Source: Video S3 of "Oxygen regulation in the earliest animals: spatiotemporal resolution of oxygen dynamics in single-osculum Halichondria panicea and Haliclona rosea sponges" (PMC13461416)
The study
The authors grow small cuttings of two demosponges, each with a single osculum (exhalant opening), on transparent oxygen-sensitive planar optodes. They use luminescence lifetime imaging to map oxygen at the sponge base over days, asking how it varies in space and time.

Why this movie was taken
It is a short excerpt from a 70.6 h recording of one untreated Haliclona rosea explant (ID 2), seen from below. The black line is the outline of the sponge base on the optode; outside it is the surrounding seawater, kept fully oxygenated, at about 15 °C, in darkness, with Rhodomonas salina algae added as food. Colour reports oxygen as % air saturation, from white (fully oxygenated) to black (anoxic), with intermediate levels in colour; no colour bar is in the frame. Single panel. The printed clock is relative time, apparently h:min (00:00 to 02:20), about 1 min per frame. Maximum theoretical resolution is about 100 µm; no scale bar.

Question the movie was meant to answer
Does oxygen at the sponge base change during this period, and if so, where, when and in what spatial pattern?

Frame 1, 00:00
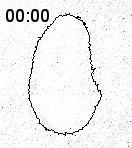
This Haliclona rosea explant is a small pump built of living tissue. In demosponges, flagellated choanocytes in many tiny chambers draw seawater through surface pores (ostia) into incurrent canals, filter out food such as the Rhodomonas supplied here, and push the water through excurrent canals to the single osculum. Flat pinacocytes line the canals and cover the body, and a basal layer glues it to the optode. The mesohyl between the canals holds motile cells and microbes. With no blood or circulatory organ, deep tissue depends largely on this current for oxygen, because diffusion alone reaches only a short distance into respiring tissue. Oxygen at the base therefore reports supply by flow and diffusion minus local consumption, and the recording asks whether that balance shifts, and where.

At the start, supply keeps up everywhere: the base inside the outline is as oxygenated as the surrounding seawater, with no anoxic core or gradient from the rim. In darkness photosynthesis cannot be adding oxygen, so the canals are probably well flushed, although the current itself is not visible. The interior shows no deficit above the sensor noise that speckles both sponge and water. The only hint of one is a trace just inside the flank opposite the angular bulge, barely stronger than that noise.

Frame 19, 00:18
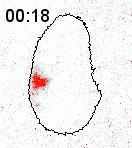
Oxygen supply has fallen behind consumption in one patch of the base, just inside the flank opposite the angular bulge. A faint deficit there at 00:03 strengthens by 00:09, reaches inward as a narrow tongue by 00:12, then fills into a compact low-oxygen patch about a fifth of the sponge's width. A second, much weaker deficit is emerging farther along the same flank. The remaining base stays near saturation, so the whole pump has not stopped.

The rim should be the easiest place for seawater oxygen to diffuse in, so this is not a simple diffusion-starved core. Probably local flushing has dropped, through closed ostia, constricted canals or idle choanocyte chambers, leaving cells and microbes to drain the oxygen over minutes. The tongue may follow a canal. A local rise in respiration is also possible; the map cannot separate the two. The trace of tint at this margin at 00:00 may have been the onset.

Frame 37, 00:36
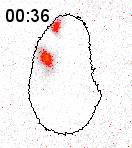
Oxygen shortage is moving through the sponge: as one stretch of flank loses supply, the stretch behind it recovers. The first patch extends along the flank toward the narrower end and deepens around 00:27–00:33. Its original site then returns close to saturation by 00:36, so the centre has shifted by about a fifth of the body length in 18 min. The weak second deficit fades too.

Recovery behind the patch argues against simple diffusive spread or a fixed hotspot of respiring cells or microbes. More likely, neighbouring canal territories lose and regain flushing in turn, perhaps as contractile pinacocytes narrow and reopen ostia or canals. Contractions travel through tissue in other sponges, but none is visible here.

At the narrow end, a separate rim territory goes from a trace at 00:33 to a clear deficit at 00:36, while the first patch shrinks. Oxygenated tissue lies between them, so this looks like an independent local failure. Such a fast drop suggests that cells there drain little stored oxygen once supply falters.

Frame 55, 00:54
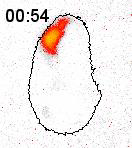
The two failing territories have joined into one low-oxygen zone along the narrow end's flank, so supply is now lost across a continuous block of tissue. From 00:36 to 00:45 the narrow-end deficit deepens and extends toward the first patch, whose trailing side keeps recovering as its front advances. The oxygenated tissue between them then fails by 00:48. The merged core becomes the most depleted tissue so far, though not anoxic, and persists to 00:54 while the tissue nearest the tip begins to regain oxygen.

This weakens my reading of two independent failures: the territories may share canals or respond to a common contraction signal. Merging probably also deepens the deficit, because core cells lose oxygenated neighbours that could supply them by diffusion. Most of the base still stays near saturation, so reduced flushing remains local. Faint deficits at mid-body and toward the broad end may be new failures beginning, but are barely above noise.

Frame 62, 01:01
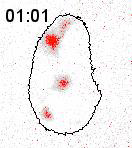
Oxygen supply is returning to the narrow-end flank while two distant territories lose it, so the shortage is changing location rather than ending. The merged zone holds until about 00:56, then loses its most depleted core and shrinks within minutes. The tissue along the rim and at the narrow end recovers most, leaving a small, moderately depleted remnant just inside the flank. This zone now shrinks mostly in place instead of travelling. Probably reopened ostia or canals are flushing it again, with diffusion from re-oxygenated neighbours eroding its edges.

The faint deficits at mid-body and near the broad end were real: both strengthen steadily to 01:01, each still small and mild. They arise far from the old zone with oxygenated tissue between, so oxygen-poor water or a deficit spreading through the tissue is unlikely to explain them. Their overlap with the recovery could mean that flow is being redistributed among canal territories, or that a shared signal acts with local delays; coincidence remains possible.

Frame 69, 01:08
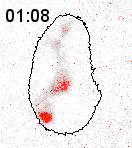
The broad-end flank is now the sponge's main oxygen-starved territory, while the narrow end is nearly resupplied. The narrow-end remnant shrinks every minute and keeps only a trace of its deficit by 01:06. The broad-end patch deepens most from 01:02 to 01:05 and then holds, so its cells probably drain their oxygen within minutes of losing flow. The mid-body deficit strengthens only until about 01:05; then its core eases slightly while the deficit spreads toward that flank by 01:08, as if the same shortfall were being shared over more tissue.

Faint low-oxygen tracks now connect the mid-body with both ends. Such narrow paths suggest canals, either poorly flushed themselves or carrying oxygen-depleted water from failing territories. If they are excurrent canals, the mid-body could be where they converge toward the osculum, but neither canals nor osculum can be seen here. This weakens my earlier dismissal of oxygen-poor water as a link between territories, although the mid-body and broad-end deficits did appear before any visible track. A contraction signal passing along the body remains possible.

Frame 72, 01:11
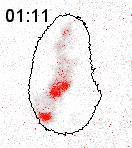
Oxygen shortage is now settling along the sponge's interior, with the mid-body becoming its largest depleted territory. The mid-body deficit deepens steadily from 01:09 to 01:11 into a compact oblique core, growing mainly on the side facing the broad-end patch. That patch stays depleted but shrinks slightly, so its supply may be starting to recover.

The faint tracks toward the narrow end broaden into a nearly continuous mild deficit, while most of the rim stays near saturation. The narrow-end spot also strengthens slightly by 01:11, so my reading of the narrow end as nearly resupplied was premature.

The axial layout would fit a shared excurrent trunk carrying oxygen-depleted water, or slowing along its length. Weaker pumping overall is another possibility, since interior tissue gets less oxygen by diffusion from the rim. However, the broad-end patch lies against the rim, so distance from seawater alone cannot explain the pattern; local flow failure probably still contributes.

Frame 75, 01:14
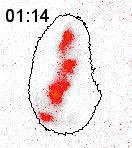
Oxygen supply is now failing almost in step along the sponge's long axis, a change from the territory-by-territory failures of the first hour. From 01:11 to 01:14 the faint axial deficit deepens into two new cores, one in the narrow end and one between it and the mid-body. The steepest loss comes after 01:12. The mid-body core, which failed a few minutes earlier, also deepens slightly and extends toward the broad end.

Because the two new cores darken together, slow spread along the axis from the mid-body is unlikely. Flow may have dropped along a common excurrent trunk, or the whole pump may have weakened, for example through osculum narrowing, which accompanies reduced pumping in the sponge Cliona orientalis (PMC5157188). However, most of the flank that failed in the first hour is well oxygenated again. The band may therefore be a broad front of reduced flow that has advanced from that flank to the axis and reaches points along its line together. The bulge-side margin ahead of it is still near saturation.

The broad-end flank patch, which had been shrinking, regains its earlier size without becoming more depleted than before, so local control of flow probably still operates there. A faint new trace appears across the broad end on the bulge side.

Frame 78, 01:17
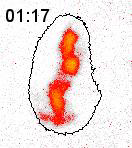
The sponge's interior is losing oxygen along almost its whole length, while the margins stay near saturation. From 01:14 to 01:17 the axial cores deepen minute by minute. The one between the narrow end and the mid-body falls fastest, overtaking the mid-body as the most depleted site, and fuses with the narrow-end core by 01:17. Such simultaneous, steady decline supports a shared loss of flow, with cells and microbes probably respiring away what oxygen remains.

The gap before the mid-body stays only mildly depleted. A trunk merely carrying oxygen-poor water should show a more continuous gradient, so local drawdown in stagnant canals or tissue now seems likelier, though some flow may persist.

The mid-body deficit also advances toward the broad end, where the flank patch weakens at the rim and extends inward to meet it by 01:17, with a faint arm appearing opposite. The flank patch is therefore joining the axial pattern after all. This branching could reflect side canals meeting a trunk, but no canals are visible.

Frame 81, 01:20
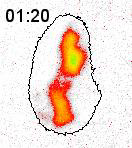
Oxygen supply is still failing along the sponge's axis, but the two halves now behave differently. Toward the narrow end, the fused cores deepen each minute, and by 01:20 the site nearer mid-body is the most depleted tissue so far, though not anoxic. Its deficit also pushes sideways toward the bulge-side flank, where only a trace existed at 01:17. Because seawater diffusion should help most near that rim, a neighbouring canal territory has probably lost flushing too; outward spread of the deficit could contribute.

Toward the broad end, the mid-body core lengthens and deepens modestly as the faint arm on the bulge side fills in. The opposite flank arm fades almost to a trace, so my reading that the flank patch was joining the axial pattern holds only for its inner part; the rim is being resupplied.

The gap between the halves stays mild, and the adjoining mid-body tissue regains a little oxygen. Some flow probably persists there, which argues against a uniform pump shutdown.

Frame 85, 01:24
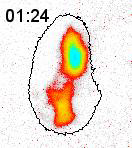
The narrow-end half is running down its oxygen fastest, with its core now the most depleted tissue so far, though not anoxic. From 01:20 to 01:24 this core deepens and widens every minute, while the outer edge of the deficit hardly moves except where the notch facing the bulge-side rim fills in. The separate lobes thus become one oval with nested oxygen levels. That is what a poorly flushed block of respiring tissue should produce, with oxygen diffusing in from its edges. The block lies off-centre, leaving a wide oxygenated margin on the opposite flank, so its boundary probably marks where canals are still flushed rather than distance from seawater.

The broad-end half deepens only modestly, and its old flank trace nearly disappears. By 01:24 a narrow low-oxygen bridge joins the halves on the bulge side, while the rest of the gap stays mild. The persisting flow I suggested there is therefore probably confined to the opposite side. A short arm also extends from mid-body toward that flank.

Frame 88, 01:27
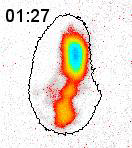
The narrow-end core is still consuming oxygen faster than it is supplied, while tissue at the edges of the deficit is being resupplied. From 01:24 to 01:27 the core lengthens toward the tip and its centre falls to the lowest level so far, though still not anoxic. The pointed extension beyond it holds until 01:26, then largely recovers by 01:27, leaving a steep oxygen gradient across the tip-facing edge. A deepening sink should drain its neighbours by diffusion, so this recovery probably means that local canals or ostia are flushing again.

The mid-body arm toward the flank opposite the bulge likewise breaks up after 01:25 and fades to a trace. The bridge on the bulge side instead thickens and deepens, making the deficit one winding axial band, while the broad-end core barely changes or eases slightly. This resembles a stagnant shared trunk losing its side branches as they are re-flushed, but that anatomy remains a guess.

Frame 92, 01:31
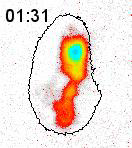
The sponge's axial oxygen shortage has passed its peak, and supply is returning from inside the depleted band. The narrow-end core stays at its lowest level until about 01:29, still not anoxic. Its mid-body-facing half then regains oxygen, most sharply from 01:29 to 01:30, leaving a compact core nearer the tip by 01:31. The broad-end half recovers evenly over the same minutes, while the tip and flank traces keep fading.

The deficit's outline barely contracts, whereas diffusion from oxygenated margins alone should erode it from the edges inward. Probably canals within or just above these blocks are being flushed again, raising oxygen throughout them; a fall in local respiration is a less likely alternative.

The bridge between the halves hardly changes and is now more depleted than the broad-end tissue. This weakens my idea of a single stagnant trunk, because flow resuming along it should also refresh the bridge. Separately controlled canal territories responding at similar times fit better.

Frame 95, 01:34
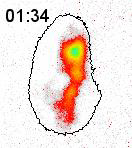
Oxygen supply keeps returning to the narrow-end block, and the broad-end tissue is now coming back too. The narrow-end core shrinks each minute and its centre regains oxygen, clearly from 01:32 on, while the tissue between it and the bridge recovers more gently. The broad-end deficit fades from its far end and its side away from the bulge, breaking up most by 01:34.

The outline, nearly fixed before 01:31, now contracts, but unevenly: it withdraws mainly at the narrow end's tip-facing corner and beside mid-body, both on the side away from the bulge. The narrow-end deficit's bulge-side edge moves little although it lies closest to seawater. Diffusion probably helps erode the edges, but this asymmetry suggests that canals on the well-oxygenated flank are re-flushing the neighbouring tissue.

The bridge still barely changes. Its canals probably remain poorly flushed, or carry oxygen-depleted water drained from both halves; the map cannot tell which.

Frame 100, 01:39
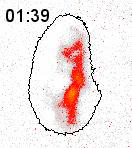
Oxygen is now reaching the narrow-end block from within: the site that was the sponge's most depleted tissue recovers every minute and by 01:38 is better oxygenated than the tissue around it. A mildly depleted gap opens almost exactly where the core lay and by 01:39 has lost about half the deficit that its rim still holds. Diffusion inward from the margins cannot make a former minimum overtake its surroundings. Probably a canal at or just above this spot has reopened and is delivering fresh seawater to the base. A local drop in respiration could slow oxygen loss, but would not by itself supply the oxygen.

The mid-body does not follow. It becomes the most depleted remaining site simply by holding its level while the rest recovers, and the broad-end flank side fades to leave a narrow axial strip. With the narrow end so improved, oxygen-poor water draining from it is a weaker explanation for the bridge; poor local flushing, or drainage from elsewhere, fits better.

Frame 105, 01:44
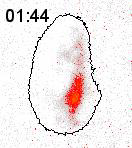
Oxygen supply is now returning along most of the axis, leaving mid-body and the adjoining bridge as the last clearly starved territory. The depleted rim around the narrow end's recovered gap fades mostly in place, fastest from 01:40 to 01:42, to a trace by 01:44. Its bulge-side strip lasts longest despite lying nearest seawater, so renewed canal flow probably matters more here than diffusion across the rim.

The mid-body core stays at its lowest until about 01:40, then regains oxygen too, while the broad-end strip breaks up after 01:41. The deficit therefore shrinks from both ends onto one compact oval. Mid-body was also among the first axial sites to fail, so its outage has been long.

With both halves nearly resupplied, my suggestion that they drained oxygen-poor water into this region weakens further. Its own canals are probably reopening late, although oxygen diffusing in from recovered neighbours could explain some of the shrinkage.

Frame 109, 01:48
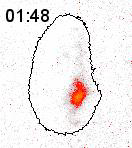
Mid-body is now the sponge's only clearly starved territory, and it is still losing oxygen at its core while the rest of the axis is resupplied. From 01:44 to 01:48 the traces at the narrow end fade minute by minute almost into sensor noise, the broad-end strip nearly disappears, and the bridge recovers from its narrow-end side. Yet the mid-body centre deepens slightly, mostly after 01:46, though it stays far from anoxic. Its renewed decline corrects my view that its canals were already reopening: that recovery stalled.

The patch also shifts toward the bulge, as tissue on its opposite side regains oxygen and its bulge-facing edge advances a little. Diffusion from well-oxygenated neighbours should fill in an isolated minimum, so respiration there probably still outpaces a weak local flow. The one-sided shift recalls the first hour's travelling patch, and probably reflects adjacent canals reopening on one side while others narrow on the bulge side.

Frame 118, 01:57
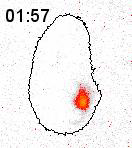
The last starved territory is still consuming oxygen faster than it is supplied, and it is creeping through the tissue rather than shrinking in place. From 01:48 to 01:54 its core deepens to its lowest level of this isolated phase, then eases slightly by 01:57, never nearing anoxia. Meanwhile the lobe facing the narrow end and the side away from the bulge regain oxygen, while the opposite edge advances, so the centre moves toward the bulge and broad end by roughly a twentieth of the body length. That is slower than the first hour's travelling patch, but the same pattern of recovery behind and loss ahead.

Probably canals are reopening on the trailing side as others narrow ahead, though redirected flow could do the same. The narrow end falls to sensor noise by about 01:54, so this outage no longer depends on any visible shortage there. A faint broad-end trace persists beside the patch, also slightly nearer the bulge side, and may share its poorly flushed canals.

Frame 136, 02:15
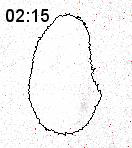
The last starved territory is being resupplied, ending the sponge's oxygen shortage without any anoxia. Recovery is fastest from 01:57 to 02:00, when the depleted core nearly vanishes and only a small, mild remnant stays on its side facing the bulge and broad end. That remnant then fades almost in place, weak by 02:06 and close to sensor noise by 02:15, while the broad-end trace also disappears. The creeping I described at 01:57 has therefore stopped: the tissue ahead no longer fails.

Such a rapid gain throughout the core probably means its canals reopened. The slower tail could reflect incomplete flushing at the last site, or simply a shrinking deficit relaxing as supply again exceeds respiration.

The base is nearly back to its 00:00 state after some two hours of shifting local outages. This reversibility, in an untreated sponge, fits intrinsic regulation of canal flow better than lasting damage or blockage, although the flow itself remains unseen.

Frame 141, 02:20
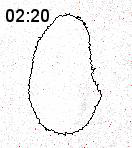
The sponge is holding its recovered state: supply meets respiration across essentially the whole base, and no territory begins to fail. The last remnant beside the bulge stays in place and fades slightly further. By 02:20 only a faint trace remains, close to sensor noise. The scattered specks elsewhere flicker from minute to minute without building into a patch, unlike the early deficits, which strengthened steadily.

A trace this weak and stationary probably marks tissue whose canals are almost fully flushed, with respiration still slightly lowering oxygen there, though a small sensor offset could look the same.

Over the whole record, oxygen loss crossed this untreated explant in one direction, from the flank opposite the bulge, through the long axis, toward the bulge, with recovery following behind. It advanced in steps from territory to territory. Nearly three-quarters of the base was depleted at some point, but never more than about two-fifths at once, and none went visibly anoxic. A travelling change in canal flow is the likeliest cause, but oxygen alone cannot show whether ostia, canals, choanocytes or osculum changed, and one episode cannot show whether the pattern repeats.

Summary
Sponge tissue has no circulation, so it depends on choanocyte-driven water flow, plus short-range diffusion, to replace the oxygen that its cells and microbes respire. In this explant, oxygen loss swept once across the body, from the flank opposite the bulge toward the bulge, with recovery behind it. The base began near saturation (00:00). A deficit appeared by 00:03 just inside that flank, travelled toward the narrow end (00:18–00:36) and merged with a second one there by 00:48. As that zone recovered, mid-body and the broad-end flank lost oxygen (01:01–01:08). From about 01:11 oxygen fell along most of the long axis, reaching its lowest level in the narrow-end half at about 01:27–01:29, without visible anoxia. Recovery followed from 01:30. The narrow-end core refilled from within by 01:38–01:39, while a mid-body outage crept toward the bulge and largely cleared from 01:57 to 02:00. By 02:20 only a trace remained. Probably a travelling change in canal flow closed and reopened supply to successive territories, but neither flow nor contraction was visible.

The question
Yes: oxygen at the base changes strongly, locally and reversibly. The pattern is an advancing front: sites nearer the bulge failed later and recovered later, at roughly one body width in an hour and a half, and a typical site stayed depleted for about 20 min. Nearly three-quarters of the base was depleted at some time, but at most about two-fifths at once (01:26), so oxygenated and depleted tissue coexisted throughout. The advance was stepwise: small patches in the first hour (01:08 shows the broad-end and mid-body ones), an axial band at its most extensive (01:24), and a winding remnant during recovery (01:39). The movie shows the cause only indirectly: the frames cannot give exact percentages without a colour bar or separate reduced flow from raised respiration. Contraction itself raises oxygen uptake in Tethya wilhelma (PMC5800844), so both may contribute.

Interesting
First, the front fits a slow contraction or signalling wave. I am confident of the direction, not its cause. In the freshwater sponge Ephydatia muelleri, contractions triggered by shaking pass across the body as a wave (PMC11883242), with a cycle of about 40 min (PMC9287330); this sweep is slower. Companion recordings of the same explant show that low-oxygen episodes recur in other forms: a rotating wave (Video S1), and a nearly synchronous loss over the whole base that reaches anoxia while a thin rim keeps oxygen (Video S2). That contrast argues against a full pump stop here. Side-view imaging with particle tracking, synchronised with the optode, could test it.

Second, the most depleted core becomes better oxygenated than its surroundings by 01:38–01:39. Diffusion from the margins cannot do this, so a canal probably reopened there; I am fairly confident. Micro-CT or histology of the mapped explant could check for a canal at that site.

Third, tissue between the failing halves stays mildly depleted at 01:20, then on its bulge side becomes a persistent bridge (01:24) that recovers late. The front may recruit separately controlled canal territories; this is tentative. Repeated episodes would show whether territory borders recur, and locally blocking the flow would test whether they are independent.

